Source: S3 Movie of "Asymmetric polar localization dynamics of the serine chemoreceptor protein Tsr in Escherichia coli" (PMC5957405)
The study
The authors use ensemble and single-molecule fluorescence imaging, with photobleaching, in living E. coli K-12 cells to examine how the membrane receptor Tsr comes to be located at the cell poles.

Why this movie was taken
It is a direct observation of Tsr-Venus under continuous 488 nm laser illumination, close to total internal reflection. The strain (BW36931) makes a Tsr fusion to the fast-maturing yellow fluorescent protein Venus, at a low level, from a single chromosomal copy. Cells are stuck to polyethyleneimine-coated glass. One small field, one channel in greyscale: brightness reports Tsr-Venus, as single molecules or clusters; the cell outline is not marked. By the authors' convention the brighter pole is the "old" pole and the dimmer one the "young" or "new" pole. Video rate 30 fps; the printed clock runs from 0 to 31 s. The scale is not stated, nor whether this cell was bleached beforehand.

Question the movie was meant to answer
Where in the cell is Tsr-Venus signal seen over time, and does it stay in place or move?

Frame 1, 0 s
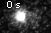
Tsr is the serine receptor of *E. coli*, an inner-membrane protein whose dimers group into trimers and, with the kinase CheA and the adaptor CheW, pack into large signalling arrays. Serine binding outside the cell lowers CheA activity, and so CheY phosphorylation, which lets the flagellar motors keep the cell swimming smoothly; packing lets neighbouring receptors amplify small changes in serine. In other work these arrays sit mostly at the cell poles. Receptors might get there by diffusing through the membrane until a polar array captures them, by clustering along the sides and then moving poleward, or by direct insertion at the pole; membrane curvature and polar proteins may help hold them. Following Tsr-Venus under continuous excitation tests whether receptors stay put or move, although Venus bleaching will also remove signal over time.

At the start, this cell holds most of its detectable Tsr-Venus in one compact, intense cluster, presumably the array at the old pole. The cluster saturates the display, so its receptor number and inner structure cannot be read. A weak, grainy haze reaches farther from the cluster on one side and ends a little over one cluster width from its edge. This side is probably the cell body, lit by sparse or fast-diffusing receptors and autofluorescence, so the young pole should lie near the haze's far limit. No distinct second cluster marks it yet.

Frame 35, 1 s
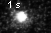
The polar cluster holds its position through the first second, as expected if its Tsr is held in an array rather than spreading through the membrane. In other work, inner-membrane proteins of *E. coli* diffuse at roughly 0.1 to 0.4 µm²/s (PMC4276291); even 0.1 µm²/s would let a free receptor wander about 0.6 µm in a second, so an untethered group should already have begun to disperse. Bleaching-recovery work on another *E. coli* receptor, Tar, found little exchange at clusters (PMC3203854). Trimer contacts and CheA–CheW links probably provide the hold.

The cluster's saturated core flickers from frame to frame but is already about a sixth smaller by 1 s, with no shift in position, so Venus bleaching has probably begun. Saturation would still hide single receptors joining or leaving.

The haze keeps returning on the same side of the cluster and dims over the second, which supports its being the cell body, with fast, sparse Tsr-Venus blurred together, autofluorescence, or both, bleaching alongside the cluster. No second polar cluster or travelling spot has appeared.

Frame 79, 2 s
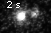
A separate group of Tsr-Venus appears outside the polar array and seems to start right beside it. A compact spot lies almost against the array's body-facing edge about a tenth of a second before 2 s, blurs into a patch farther into the cell body, then sharpens at about one array width from the edge. It is much dimmer than the array, so probably one or a few receptors. A freely diffusing receptor could cover that distance, so one group leaving the array's edge is possible. A receptor drifting along the membrane into the thin illuminated layer, or Venus recovering from a dark state, would also fit, and the blurred sighting between the two spots prevents a firm link. The final position is in the far half of the haze, so a young-pole site cannot be excluded.

The array keeps its place, which supports tethering. Its saturated core is about a seventh smaller than a second ago, continuing the earlier shrinkage and probably showing Venus bleaching.

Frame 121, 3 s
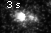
Tsr outside the polar array behaves as a mobile population rather than a fixed second cluster. Signal is now present in nearly every frame, wandering between roughly half and one and a half array widths from the array's edge and from one flank toward the middle of the cell. It sharpens into a compact spot, smears for a frame or two, then sharpens again nearby. Successive sightings lie closer together than they would if different receptors lit up at random across the cell body, so much of this is probably the continuous movement of one small group. Diffusion explains the alternation: a fast receptor blurs during an exposure and a slower one looks compact. Two patches sometimes show at once, as at 3 s, when the brighter lies nearer the array, so at least one more receptor group is probably present. No stable young-pole array forms, and no spot is seen merging with the polar array.

The polar array stays in place, still consistent with tethering. Its core is only slightly smaller than at 2 s, and smaller than at the start.

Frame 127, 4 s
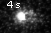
Tsr outside the array keeps moving and loses its compact form again within about 0.2 s. The two patches present at 3 s both persist for most of this time, one nearer the array and shifting toward a flank, the other near the far part of the cell body, so at least two receptor groups are probably lit together. By 4 s they have become scattered, weaker signal. At 0.1 µm²/s a receptor would typically move about 0.3 µm in this time, enough to shift and smear a spot, and Venus blinking, departure from the illuminated layer or too few photons could add to the dimming. The far patch is too brief to indicate a stable young-pole array.

A small bright patch touches the array at 4 s, but a single frame cannot show capture or release. The array stays in place, though so short an interval adds little to the case for tethering.

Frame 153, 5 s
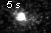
A small group of Tsr receptors stays lit and mobile outside the array, then goes dark abruptly. For about 0.7 s a patch is present in nearly every frame, roughly half to one array width from the array's edge, crossing from one flank toward the other and back within about half an array width in the long direction. The haze of the cell body is about as broad as the array, and *E. coli* is typically just under 1 µm wide, so half an array width is probably near 0.4 µm. At 0.1 µm²/s a free receptor would wander about 0.5 µm in this time, so free diffusion inside a narrow cell could account for the movement, and a temporary hold is possible but not needed.

Shortly before 5 s the compact spot falls to less than half its brightness within about two video frames and leaves only weak signal. So sudden a loss fits Venus bleaching or blinking, or exit from the illuminated layer, better than slow dispersal. No spot is seen merging with the array, so this is not evidence of capture. The polar array remains in place, its edge changing within flicker.

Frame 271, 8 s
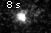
The polar array outlasts the expected spread of free receptors: at 0.1 µm²/s, untethered Tsr would typically wander about a micrometre over these three seconds, yet the array stays compact and in place. This supports tethering more strongly than the shorter intervals did. Its saturated core swells briefly around 6 s, but by 8 s it is smaller than at 5 s and only about half its initial area, so gradual bleaching of Venus shows through the flicker. Saturation still hides exchange of receptors.

Tsr outside the array appears in bouts. A dim patch remains in the cell body for about half a second after 5 s, then almost two seconds pass with no clear spot, although the haze stays. Signal next appears close to the array around 8 s, then about one array width from its edge, where it comes and goes for roughly half a second, brightest near the end, before only diffuse signal is left. A receptor entering the illuminated layer and diffusing outward could do this; a Venus recovering from a dark state could too. The gaps prevent linking every sighting, and no lasting young-pole cluster appears.

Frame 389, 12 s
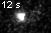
The polar array keeps its Tsr in place for about four more seconds, which extends the evidence that these receptors are tethered. Its saturated core shrinks by roughly a seventh and the dim rim around it fades too, so Venus is bleaching without visible replacement, though slow exchange would not show.

A small Tsr group moves through the cell body from about 10 to nearly 12 s. It first shows roughly one array width from the array's edge, moves in to about half that distance over a few tenths of a second, and after brief losses goes out again along one flank. Neighbouring sightings lie close together, as expected of one diffusing group rather than unrelated receptors, although the gaps leave room for a second one. It fades before 12 s, and only haze and weak flecks remain. No merging with the array and no young-pole array are seen.

Faint haze also surrounds the array on its opposite side, as blurred light from the array would, but at the same distance the body side is about twice as bright, so most of the haze still seems to belong to the cell body.

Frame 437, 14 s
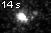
Sparse Tsr lights up repeatedly near the far limit of the cell-body haze, probably close to the young pole. A patch about one and a quarter array widths from the array's edge lasts for roughly a quarter of a second early on, weakens, then returns at intervals over the last half second, reaching about one and a half widths out. The haze itself stops only slightly beyond this, so these receptors may be visiting the young pole, and the rounded end of the membrane would limit how far they can wander. Loose, temporary binding there is possible, as are successive receptors or blinking Venus, since the sightings are separated by dark frames. At 14 s a smaller spot lies nearer the array, but no path links the two.

The polar array stays in place, as expected of tethered receptors, with little change in core size. Its body-facing edge bulges briefly at about the same spot more than once; receptors adjoining the array could cause this, but flicker could too, so it does not show capture or release.

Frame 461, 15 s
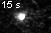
A few Tsr molecules linger close to the far end of the cell-body haze, probably near the young pole, for about half a second. Signal there is detectable in most frames, fading and returning while its centre wanders by about a third of an array width around one and a half array widths from the array's edge. At 0.1 µm²/s a free receptor would typically move about 0.4 µm in that time, somewhat more than this shift probably represents. Loose binding at the young pole could explain it, but so could the cell's end simply confining a diffusing receptor, or successive receptors arriving there. The last bright sighting drops to background within about four video frames, and nothing distinct follows by 15 s; Venus blinking or bleaching, or exit from the illuminated layer, fits better than slow dispersal.

The polar array stays tethered in place, its core slightly smaller by the end. Its body-facing bulge vanishes within about a tenth of a second, and brief spots beside it form no path, so neither capture nor release is shown.

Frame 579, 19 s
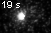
A small Tsr group wanders across the width of the cell body for about one and a half seconds, from nearly 17 s to 18.5 s. It first shows as an elongated patch on one flank, roughly one array width from the array's edge, moves to the middle of the cell and then the opposite flank within about half a second, returns to the first flank, and crosses once more before fading. Consecutive sightings lie closer together than random lighting of unrelated receptors would give, so one diffusing group is the simplest explanation, although short gaps leave room for a second. The path spans most of the visible cell width, so the group is not fixed at one site, though it stays at about the same distance along the cell. It makes no contact with the array, so capture is not shown.

Before this bout almost nothing but haze lay outside the array, apart from one isolated flash lasting a single sampled frame, and by 19 s only weak flecks remain. The polar array keeps its Tsr in place, with no further shrinkage during these four seconds beyond flicker.

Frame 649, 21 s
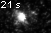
A small group of Tsr receptors may leave the polar array here and move out through the membrane, the clearest outward path so far. After about a second and a half with no distinct spot, the array stretches toward one body-facing flank at about 20.5 s, and in the next frames a bright, compact spot stands against that flank. It hovers there for roughly a third of a second, then signal reaches farther along the same flank, and by about 0.8 s after the first stretch a compact spot lies roughly one array width from the array's edge. Short dark gaps follow, but the spot returns close by and is still there, dimmer, at 21 s. A freely diffusing receptor could cover this distance, so no directed transport is needed.

Release of a few receptors from the array's rim would look like this. So would a free receptor entering the illuminated layer beside the array, or Venus recovering from a dark state there, and saturation hides whether the array lost anything. The array itself stays in place, and its core is no smaller at the end than at 19 s.

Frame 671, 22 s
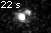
Tsr outside the array shows two behaviours here: a brief pause about one array width from the array's edge, then abrupt changes of position. The outer spot brightens and stays within about a quarter of an array width for roughly a quarter of a second, so the outward movement suggested at 21 s does not continue. Signal then stretches from that region back to the array and, in the next frames, shows both beside the array and farther out. The outer spot sharpens about a tenth of a second later and turns diffuse. By 22 s a bright, broad patch lies only about half an array width from the array's edge.

The last inward change takes less than a tenth of a second and covers about half an array width, more than a receptor at 0.1 µm²/s would typically travel. Together with the two signals seen at once, this suggests that two receptor groups are lit in turn, or one that blurs as it moves quickly. A dim gap still separates the final patch from most of the array's edge, so neither capture nor release is shown.

The array stays in place, still consistent with tethering, and its core size is within recent fluctuations.

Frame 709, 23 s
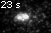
A small Tsr group moves away from the array along the cell over about a second, and this time the path is nearly unbroken. The bright patch left about half an array width from the array's edge at 22 s smears and then sharpens slightly farther out. It stays along the same flank for some 0.4 s, then reaches the far part of the cell body as a bright, compact spot, and becomes dimmer near the far limit of the haze, about one and three-quarter array widths from the array. Sightings recur at intervals of about a tenth of a second, each close to the last, so one diffusing group is more likely than different receptors lighting up in sequence. At 0.1 µm²/s a free receptor would typically wander about 0.6 µm in a second and can go farther, so diffusion suffices without directed transport. It probably reaches the neighbourhood of the young pole. Nothing shows release from the array.

At 23 s the polar array, compact one sampled frame earlier, appears as two joined lobes, less saturated and nearly twice as long as wide. It straddles its old position, so light seems redistributed rather than receptors added. Cell wobble during the exposure or defocus is likelier than so fast a split of a tethered array, though a real rearrangement cannot be excluded from one frame.

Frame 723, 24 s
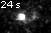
The polar array recovers its compact form almost at once, so its receptors were probably never separated. The two lobes at 23 s merge into one saturated, elongated cluster, which shortens over roughly 0.2 s and is compact again, close to its old position, through 24 s. Cell wobble or a brief loss of focus explains this better than a tethered array splitting and reassembling so quickly, and the restored saturation argues against a large loss of Tsr-Venus.

The Tsr group that travelled outward lingers near the far limit of the cell-body haze, probably close to the young pole, and then starts back. For about 0.4 s, signal keeps appearing one to one and a half array widths from the array's edge, first at its farthest point and then somewhat nearer, shifting by less than half an array width overall. The cell's end may simply stop it going farther, so a small net shift here does not require binding; loose, temporary holding at the young pole is also possible, as are successive receptors. By 24 s the patch is more diffuse, and neither capture nor release is shown.

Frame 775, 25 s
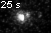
A small Tsr group spends most of a second in the middle of the cell body and then moves in to the polar array. It drifts from one flank to the other within about 0.3 s, then stays on that flank for about 0.8 s, roughly three-quarters to one and a quarter array widths from the array's edge, with its centre shifting by half an array width or less. A free receptor at 0.1 µm²/s would typically wander about 0.55 µm in that time, probably a little more than this, so the group may be slowed or briefly held, but the narrow cell also limits its path.

The spot then comes closer over about a quarter of a second, until a broad patch touches the array's body-facing flank. No distinct signal shows for roughly 0.2 s after that, and a spot then stands beside the array on the same flank through 25 s. The close succession of positions makes one diffusing group likelier than separate receptors during the approach. This is the best candidate yet for a receptor meeting the array, as diffusion and capture would require. A dim strip still separates the final spot from the array's core, so capture itself is not shown.

The array stays tethered in place; its slightly smaller core fits continued bleaching or flicker.

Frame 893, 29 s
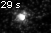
The mobile Tsr beside the array stays near it for a fraction of a second and then disappears, leaving the cell body almost dark. A spot or bright extension recurs against the same body-facing flank for roughly 0.3 to 0.6 s after 25 s, moving no more than about a quarter of an array width, and nothing distinct returns to the far cell body afterwards. Capture by the array would end the movement in this way, but bleaching of Venus while the receptor happened to be near the array would look the same, and the saturated array shows no measurable gain.

From about 27 s the body holds only faint haze, about half as bright as a few seconds earlier. Two bright flashes, including the compact spot seen on the flank around 27 s, last a single sampled frame; a similar flash appeared outside the cell between 2 and 3 s, so these may not be receptors. Signal hugs the array's flank again near 29 s, where a receptor could be visiting or held.

The polar array continues to hold its Tsr against diffusion. At 0.1 µm²/s, free receptors could wander more than 3 µm over the 29 s so far, about a cell length, yet the array is still compact and in place. Its core has stopped shrinking noticeably since about 25 s, after losing most of its initial area. No young-pole array is seen.

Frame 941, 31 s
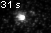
The polar array still holds its Tsr in place at the end, so the whole 31 s supports stable tethering rather than free diffusion. Its saturated core has lost about 70% of its initial area and the unsaturated rim has dimmed by a similar fraction, while its centre has stayed within a small part of its width. Venus bleaching explains this best: receptors leaving in such numbers should have brightened the cell body, which has dimmed as well. The core still saturates the display, so receptor exchange inside it remains hidden.

Outside it, mobile Tsr is now hardly detectable. The flank signal seen at 29 s lasts about 0.2 s, touching the array, and shows once more briefly; a receptor visiting or held at the rim could do this, as could blinking Venus, so neither capture nor release is shown. Near 31 s a faint patch lies about one and a half array widths from the edge for roughly a tenth of a second and barely exceeds the noise. Most visible mobile receptors have probably bleached, left the illuminated layer or joined the array.

No compact, lasting young-pole array appeared. The movie therefore shows stable polar retention and mobile receptors elsewhere, but not how Tsr reached the pole.

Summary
Tsr senses serine in the inner membrane of *E. coli*. In other work, its dimers form trimers that CheA and CheW link into large, mostly polar arrays, where neighbouring receptors amplify small serine changes. From 0 to 31 s, this cell keeps one compact Tsr-Venus array, presumably at the old pole, in nearly the same place, so its receptors are probably tethered. Its saturated core shrinks by about 70% in area, fastest in the first seconds and hardly at all after about 24 s, and its rim and the cell-body haze fade with it, as expected if Venus bleaches. The array briefly appears two-lobed at 23 s and recovers within about 0.2 s, more likely through wobble or defocus than splitting. Outside it, small Tsr groups appear in bouts (about 2–5, 8–9, 10–12, 13–15, 17–18.5 and 20.5–26 s) separated by quieter periods. In the longer bouts, successive positions lie close together, as expected of diffusing receptors rather than unrelated ones lighting up. Between 20.5 and 26 s, spots appear beside the array, move out toward the far end of the cell and come back to the array's flank. After that almost no mobile signal remains.

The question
The movie answers it in part. Tsr-Venus is seen mainly in one polar array that stays in place, clearly in the frames at 0, 4, 15 and 31 s; 23 s is a brief exception in shape. Much dimmer signal moves through the cell body. Over 0.4 s a spot typically shifts by about half an array width, and after about a second its net shift stops growing much, as expected if it diffuses within a small cell. The haze ends about one and a half to two array widths from the array's edge, so its far limit probably marks the young pole. Receptors reach that region, notably at 13–15 s and around 23 s, but form no compact, lasting array there. A few receptors appear to leave or meet the array's flank, near 20.5 s and 25–26 s, but saturation, dark gaps and bleaching leave release and capture unproven, so the movie does not show how Tsr reaches the pole.

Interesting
1. Receptors seem to make a round trip: spots emerge beside the array at 20.5 s, wander, reach the far end around 23 s, and return to the same flank by 25–26 s. A weakly held rim exchanging receptors with the free pool could explain this. Confidence is low to moderate, because dark gaps and a possible second group interrupt the path. Brighter, longer-lived labels on sparse receptors, with the array itself left unlabelled or bleached, would show whether they leave and rejoin.

2. The array dims without moving, while the free pool dims too and supplies no visible replacement. Bleached receptors may be replaced slowly, if at all, within 31 s; FRAP of another receptor, Tar, also found little exchange at clusters (PMC3203854). Confidence is low because the core is saturated. Unsaturated imaging, with only the array bleached and its recovery followed, would measure exchange, and repeating this without CheA and CheW would test their hold on receptors.

3. Receptors linger near the far end of the cell at 13–15 s and around 23 s. Loose binding at the young pole could hold them, or the curved end could simply confine them. Confidence in binding is low. Calibrated tracking with a membrane marker, comparing Tsr with a membrane protein that does not cluster and with Tsr unable to form trimers, would separate binding from confinement.

